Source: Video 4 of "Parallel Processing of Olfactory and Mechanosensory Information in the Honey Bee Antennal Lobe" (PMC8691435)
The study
The authors use in vivo two-photon calcium imaging of the antennal lobe, the first olfactory neuropil, in mounted honey bees (Apis mellifera), and test clean air, odor and oscillating-air stimuli aimed at the head.

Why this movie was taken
It belongs to a test of different air modulation frequencies. A small winglet in front of the bee oscillates within a weak airflow (0.25 m/s) at 4, 12, 24 or 30 Hz; here the left panel is labelled 4Hz and the right 24Hz. Neurons were loaded with fura2-dextran injected into the antenno-cerebralis tracts. Colour shows relative fluorescence change in %, from -25 (blue) to 25 (yellow), sign-inverted so that positive values mean rising calcium. Red outlines and numbers mark identified glomeruli, the same in both panels. Acquisition was at about 10 frames per second, field of view 280 µm; no clock is printed. Stimulus onset within the movie, and whether trials are averaged, are not stated.

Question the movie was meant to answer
Does glomerular activity depend on the oscillation frequency of the airflow, and if so in which glomeruli?

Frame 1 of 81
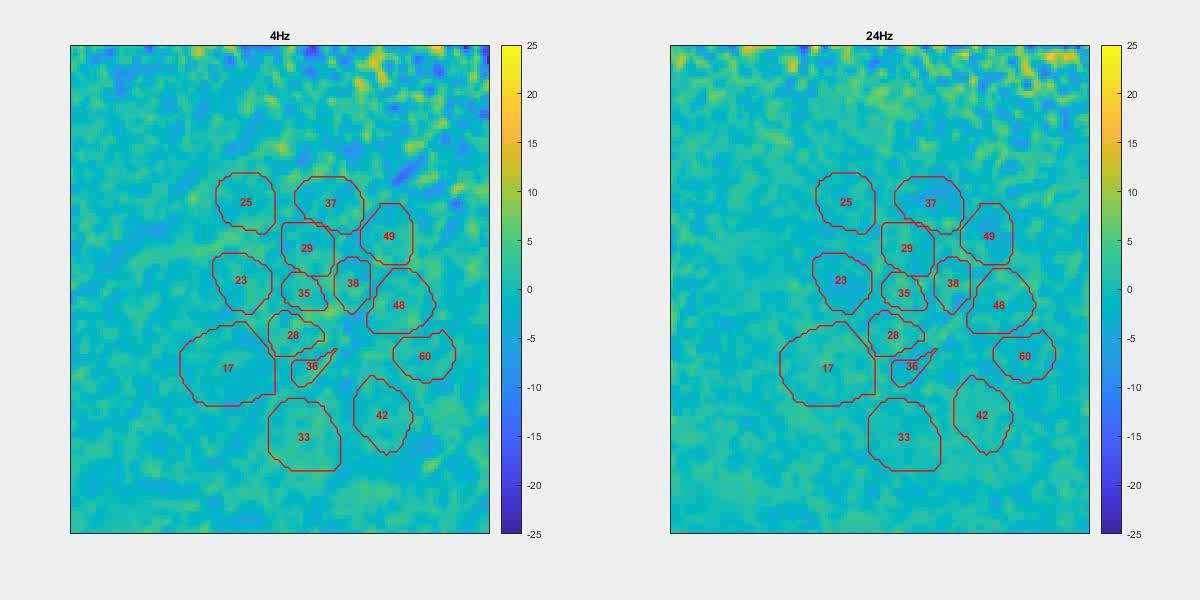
The antennal lobe is at rest, with projection neurons near their baseline calcium in both conditions. In each glomerulus, olfactory receptor axons from the antenna synapse onto projection neurons, while local interneurons, many of them inhibitory, link the glomeruli. Projection neurons carry the output through the antenno-cerebralis tracts to the mushroom body and lateral horn. Because fura2-dextran was injected into those tracts, the signal should come mainly from projection neurons, so it reports the lobe's output rather than its receptor input.

Odors normally recruit characteristic sets of glomeruli. Here the stimulus is moving air, and the test is whether oscillation at 4 or 24 Hz changes that output. Bee antennae also carry mechanosensors, including Johnston's organ, whose axons are known to end in the neighbouring dorsal lobe, the posterior protocerebral lobe and the dorsal suboesophageal ganglion (PMC6731536), so any influence from there might arrive indirectly. Sampling at about 10 frames per second cannot follow 24 Hz cycle by cycle, so a response would appear as a slower rise or fall in calcium.

All the numbered glomeruli now lie within a few percent of zero, and none stands out as a unit. The larger speckled swings lie beyond glomeruli 37 and 49, probably noise from weakly labelled tissue.

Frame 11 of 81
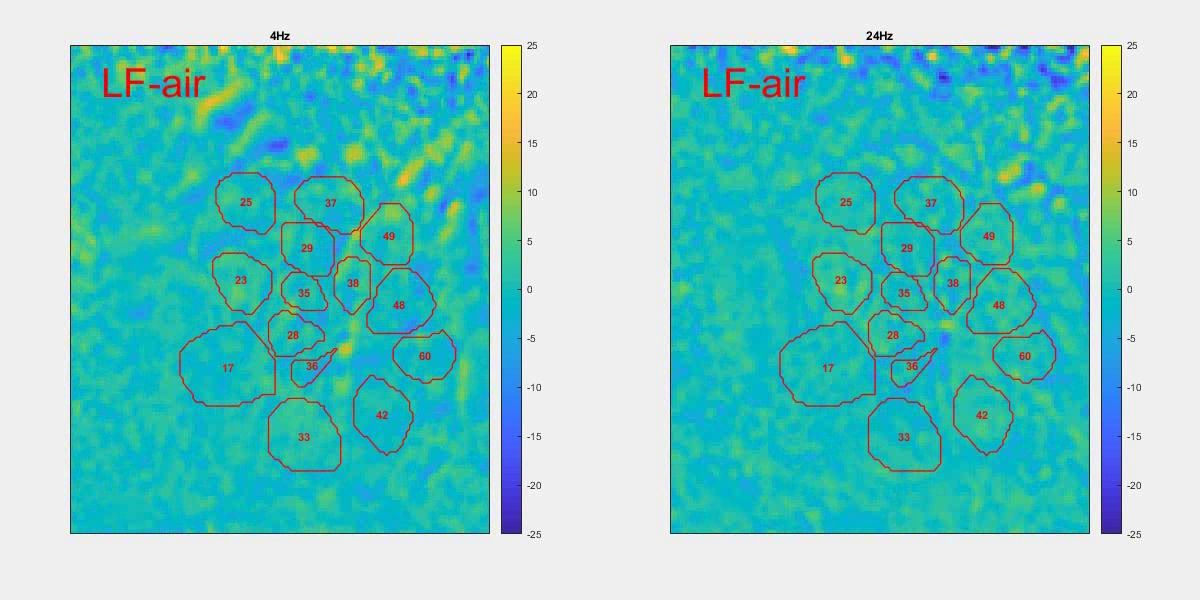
The air stimulus now appears to be on, since "LF-air" has come up in both conditions, but the projection neurons give no clear glomerular response yet. They stayed near baseline until the label appeared. At 4 Hz, paired bands of rising and falling signal then appear beyond glomeruli 25 and 37, with thinner streaks beside 38 and 48. Neighbouring bands of opposite sign along tissue edges suggest that the brain shifted slightly, rather than that calcium changed, perhaps because the air pushed on the head or the bee moved its antennae or muscles.

Glomerulus 23 looks a few percent higher in both conditions, as do parts of 38 and 49 at 4 Hz. These could be early activation, but 38 and 49 adjoin the streaks, and all the changes are close to the earlier flicker. Calcium accumulates as spiking continues, so a real response should persist and fill a whole glomerulus. No frequency dependence can be claimed yet.

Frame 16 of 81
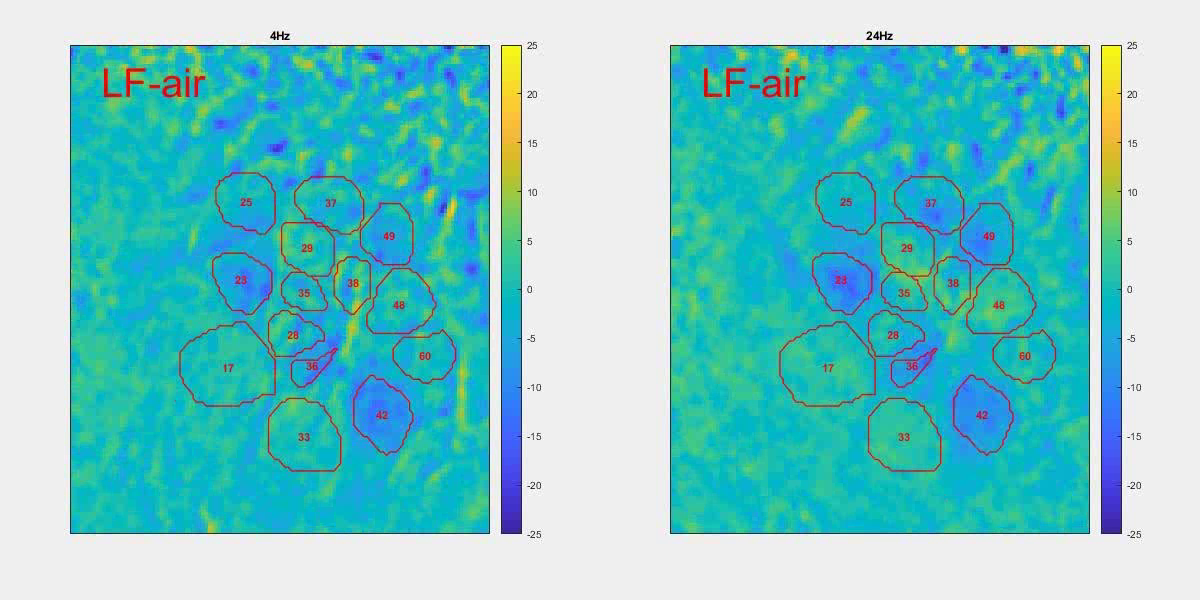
The projection neurons of particular glomeruli now lower their calcium below rest, the first clear response to the moving air. Glomeruli 23 and 42 fall by about 6-9% on average, across most of their area, at both frequencies, with weaker drops in 36 and 49, and in 37 at 24 Hz. The fall built up over the last two frames and fills the same outlines in both conditions.

About 0.2 s after the air label appeared, a one-frame disturbance crossed unlabelled tissue and glomeruli alike in both conditions, and it was gone before the fall began. The companion movies show it in every condition with air and not when the winglet beats without air (Videos 1 and 3). It is therefore tied to the air switching on, probably a brief jolt of the brain, and suggests that the drops follow the real arrival of air by about 0.3 s.

Projection neurons are known to fire spontaneously, so calcium can drop when local interneurons inhibit them or receptor drive weakens; this signal cannot separate the two. Glomeruli 29, 48 and 33 rise only slightly, close to noise.

Glomerulus 23's earlier slight rise has reversed. Its drop is a little deeper at 24 Hz, but nothing yet marks the winglet as moving, so this cannot be read as frequency dependence.

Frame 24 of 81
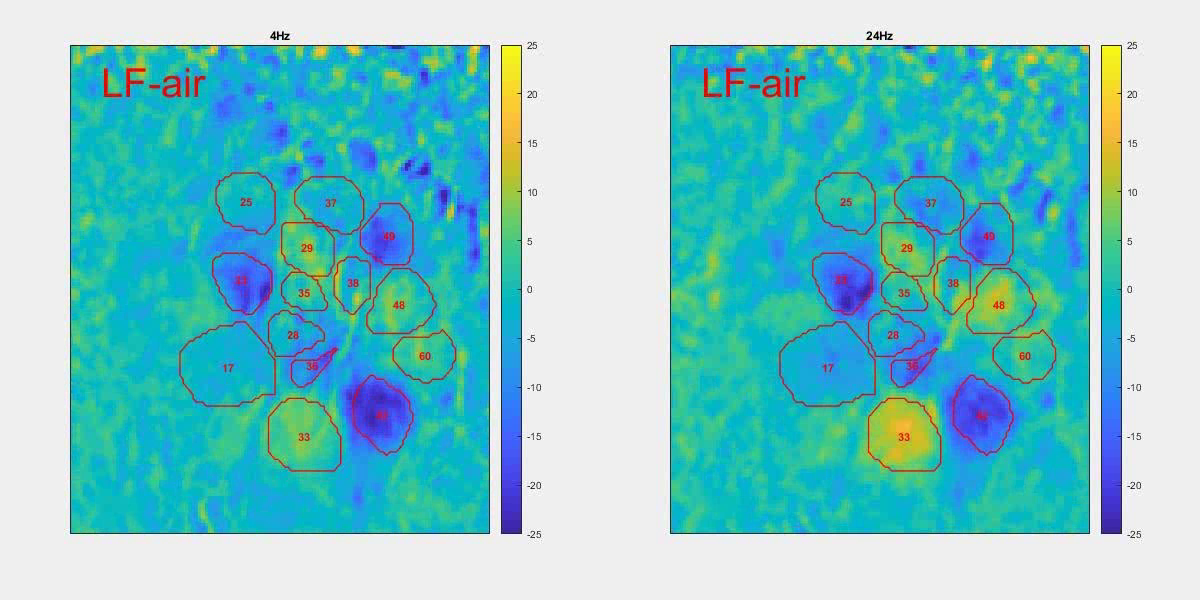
The lobe's output has now split in two, with projection neurons in some glomeruli raising calcium while those in others fall further. Glomeruli 23 and 42 reach about 14-19% below rest, and 49 about 9-13%. The rises follow the drops: at 24 Hz, 33 climbs to about 10% and 48 to about 6%, while at 4 Hz both rise later and only to about 3-5%. Glomerulus 29 reaches about 4% in both conditions, so the faint increases noted earlier in these three were the start of a response. Glomerulus 17 has begun to sink slowly in both.

Neighbouring glomeruli of opposite sign, each keeping its own outline as the change builds, make a focus shift less likely. Local interneurons probably suppress some projection neurons while others receive net excitation, but receptor drive could also differ between glomeruli. The delay before excitation appears depends on drive: in the companion movie of stronger air, 33 rises within about one frame of the drop in 42 (Video 1).

Only steady air is marked so far, and weak air without any winglet motion produces the same signs in the same glomeruli, with 33 and 48 near 7-8% (Video 1). The differences between the two panels in 33 and 48 are thus probably run-to-run variability, not an effect of oscillation frequency.

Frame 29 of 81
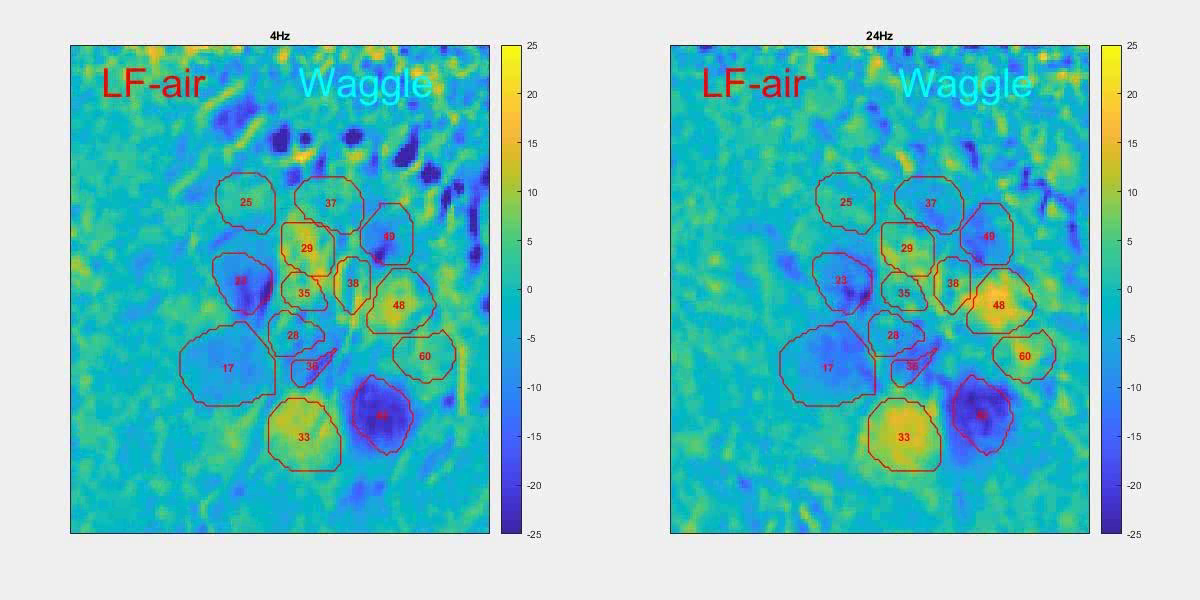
The projection neurons carry the split response into a new stimulus phase, since "Waggle" came up about 0.4 s ago and probably marks the start of winglet oscillation in the ongoing airflow. Everything that differed between conditions before the label must reflect variability or the state of the lobe, not frequency.

Most changes so far continue earlier trends. At 24 Hz, 48 climbs to about 10% and 60 begins to rise. At 4 Hz, 33 and 48 strengthen to about 6-7%, still below their 24 Hz levels. Glomerulus 17 sinks to about -6 to -8%, sooner at 24 Hz, while 42 stays near -20% and 49 eases to about -8% in both.

One glomerulus breaks its trend. At 24 Hz, 23 had been flat near -16% and lifts to about -10% within the latest frame, while at 4 Hz it is still near -12%. An abrupt change after a plateau is what a new input would produce, by relieving inhibition or adding drive, but a single frame in one condition is not enough to say so.

At 4 Hz, stronger paired bands beyond 25, 37 and 49 suggest renewed brain movement, which makes the streaky changes in 29 and 38 less trustworthy.

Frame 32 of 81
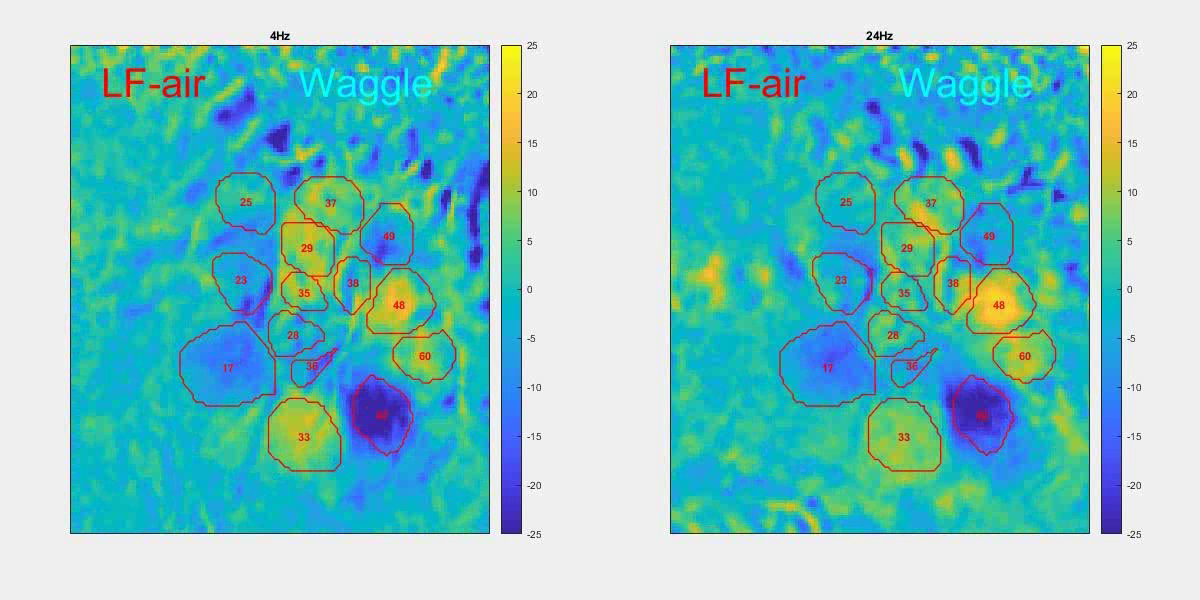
The projection neurons now answer the oscillation itself, with a step in several glomeruli at once about 0.5-0.7 s after "Waggle" came up. In both conditions 37 switches from at or below rest to about +6%, and 23 loses much of its suppression, reaching about -3% at 24 Hz and -7% at 4 Hz. Glomerulus 60 rises to about 5-8%, 48 climbs to about 9-13%, and 42 sinks to about -22%, with part of it already at the scale's limit.

Two companion movies tie this to the winglet. In weak air alone, 23 stays near -10% and 37 near rest through this period (Video 1); with the winglet beating and no airflow label, 37, 48 and 60 rise and 42 falls from rest at the same time (Video 3). The oscillation therefore adds its own glomerulus-specific input. It could act on mechanosensors, or on receptor neurons by stirring the air or odor traces; the calcium signal cannot tell which.

At 24 Hz streaks cross unlabelled tissue as the step occurs, so the head was probably jolted, and 37 and 29 may be partly affected. Glomerulus 23, away from the moving edge, is more secure.

Glomerulus 23 recovers about two frames earlier at 24 Hz, but 37 steps together in both. Glomerulus 33 now falls, at 24 Hz from about 10% to 7%, perhaps through lateral inhibition by the newly driven input.

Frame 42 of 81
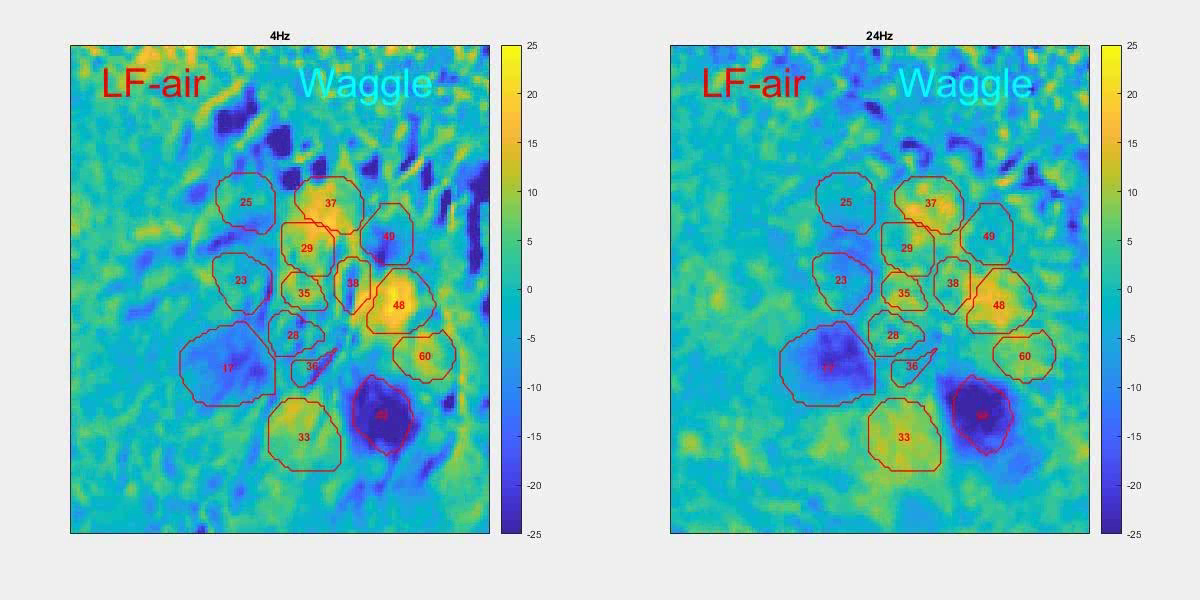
The projection neurons settle into a new pattern during about another second of oscillation. Glomerulus 23 continues back toward rest, to about -1% at 4 Hz and -4% at 24 Hz, and 37 holds near 9-11% in both. Measured from the steady-air level just before the winglet, 23 has risen by about 11-12% and 37 by 13-14% at either frequency, so this part of the response shows no frequency dependence. Persistent paired bands beside 37, stronger at 4 Hz, mean movement may add to its signal.

Glomerulus 48 peaks near 15% at 24 Hz and then sinks to about 10%, while at 4 Hz it rises more slowly to about 12%, so its early advantage at 24 Hz has gone. Adapting drive or accumulating inhibition could explain the decline.

Glomerulus 17 sinks further in both, to about -11% at 4 Hz and -14% at 24 Hz, a difference that began under steady air. Glomerulus 49 returns to rest at 24 Hz but stays near -7% at 4 Hz; it borders the moving edge, so this is less secure. Glomerulus 33 dips in both and partly recovers, to about 9% at 24 Hz and 6% at 4 Hz, restoring the order seen in steady air.

Glomerulus 42 averages about -23% in both, with more than half its area at the scale's lower limit, so further differences there would be hidden.

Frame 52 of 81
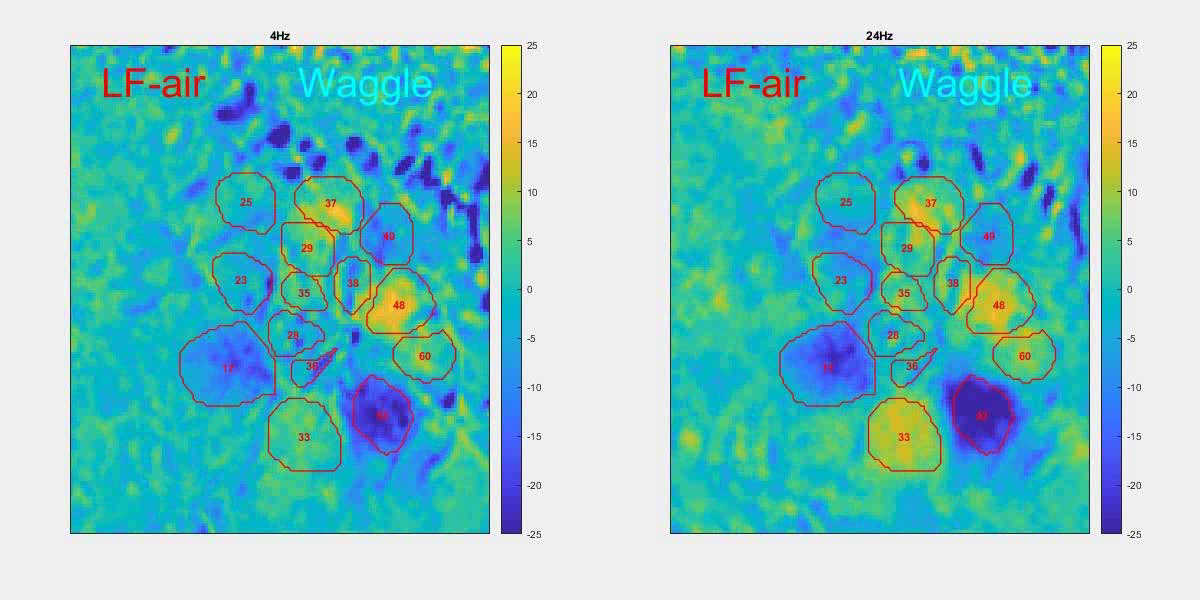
The projection neurons sustain the pattern set by air plus oscillation through about another second, with 23 staying within about 3% of rest and 37 at about 7% in both conditions. Suppression in 42 eases slightly at 4 Hz, from about -23% to -20%, and its clipped area shrinks from about half to a tenth; at 24 Hz about three quarters of 42 is at the scale's limit, so its true depth is hidden. Fading inhibition or returning receptor drive could produce the easing.

Glomerulus 33 holds about 10% at 24 Hz but only about 4% at 4 Hz, where 48 slips from about 12% to 9%, close to its 24 Hz level. Glomerulus 17 levels off at about -11% and -14%.

At 24 Hz, the paired bands beyond 37 and 49 strengthen, fade and return within a few frames, while 17, 33, 42 and 48 hold their signals. Brain movement therefore cannot easily explain those four responses, though 37, 29 and 38 remain less secure.

The gap in 33 is steady and in the direction expected of a 24 Hz effect, but it is no larger than the gap already present in steady air before the winglet moved. A companion run of weak air plus winglet reaches about 10% in 33 but only about -7% in 17 (Video 3), so these glomeruli vary between runs by as much as they differ here.

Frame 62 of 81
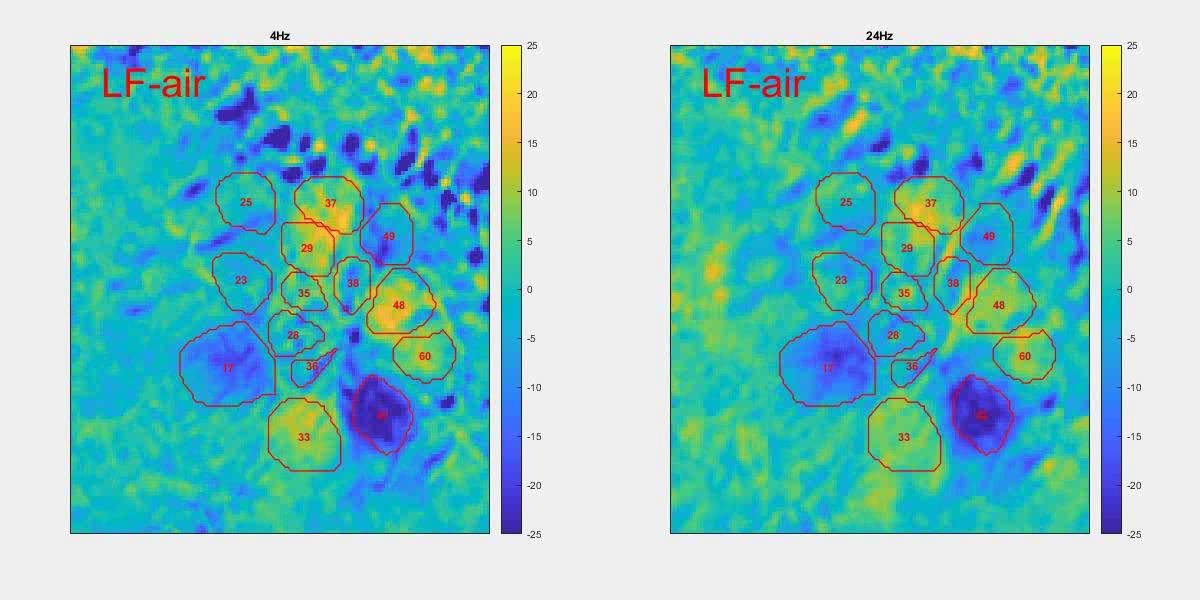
The projection neurons keep much of the pattern after the oscillation label ends: "Waggle" disappears while "LF-air" stays on, yet about 0.7 s later 23 is still near rest, 37 near 8% and 60 near 6%, with 17 and 42 suppressed. Without the winglet label, 23 and 37 have not yet gone back to their earlier steady-air levels, so their input or the network's response outlasts the label; the winglet may also take time to stop.

The 24 Hz condition relaxes in three glomeruli. Glomerulus 42 eases from about -24% to -21%, 33 slips from about 10% to 6%, and 48 falls late, from about 10% to 6%. At 4 Hz, 42 deepens slightly to about -22%, 48 stays near 9% and 33 doubles from about 3.5% to 7%, so the differences in 33 and 42 have largely closed.

When the winglet beats without airflow, 42 and 48 lose much of their response over this same period (Video 3). Loss of winglet drive could therefore explain part of the relaxation here, with the remaining air holding 42 down, although that does not explain why 4 Hz lacks it. A streak along 38 and 48 appears just as 48 drops at 24 Hz, so movement may exaggerate that fall; the changes in 42 and 33 are smoother. Spontaneous drift is still possible.

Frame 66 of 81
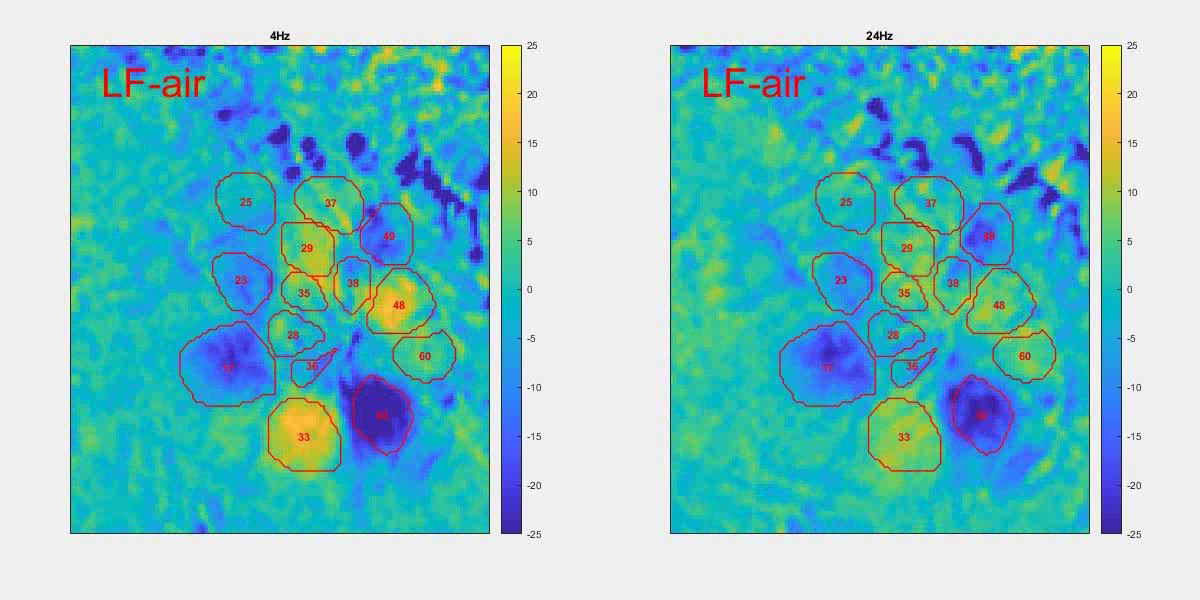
The projection neurons now fall back toward their steady-air pattern in both conditions, about a second after the "Waggle" label ended. Within about 0.2 s, 23 drops from about -2% to between -7 and -9%, 37 loses half or more of its 8% rise, 60 falls by about a third to a half, and 49 deepens to about -10%. In weak air alone, 23 sits near -10% and 37 near rest throughout this period (Video 1). The oscillation had therefore lifted 23 and 37 away from the levels that steady air sets, at either frequency, by relieving inhibition or adding drive.

The long lag could reflect a winglet that slows gradually, persistent network activity, or slow calcium clearance; 37 also fades at about this time when there was no airflow (Video 3). Because 37 and 49 border the moving tissue edge, relaxation of a brain shift could mimic part of this; 23, farther away, is more secure.

At 4 Hz, 33 climbs from about 7% to 12%, while 42 saturates further. At 24 Hz, 33 first dips to about 4%, then turns up to about 8%, and 42 eases to about -18% before settling near -20%. Excitation in 33 thus grows as the winglet's influence fades, which fits release from inhibition, earlier at 4 Hz in this run. Glomerulus 48 stays near 10% at 4 Hz and 5% at 24 Hz, holding its lower level after its streak faded, so its fall was probably real.

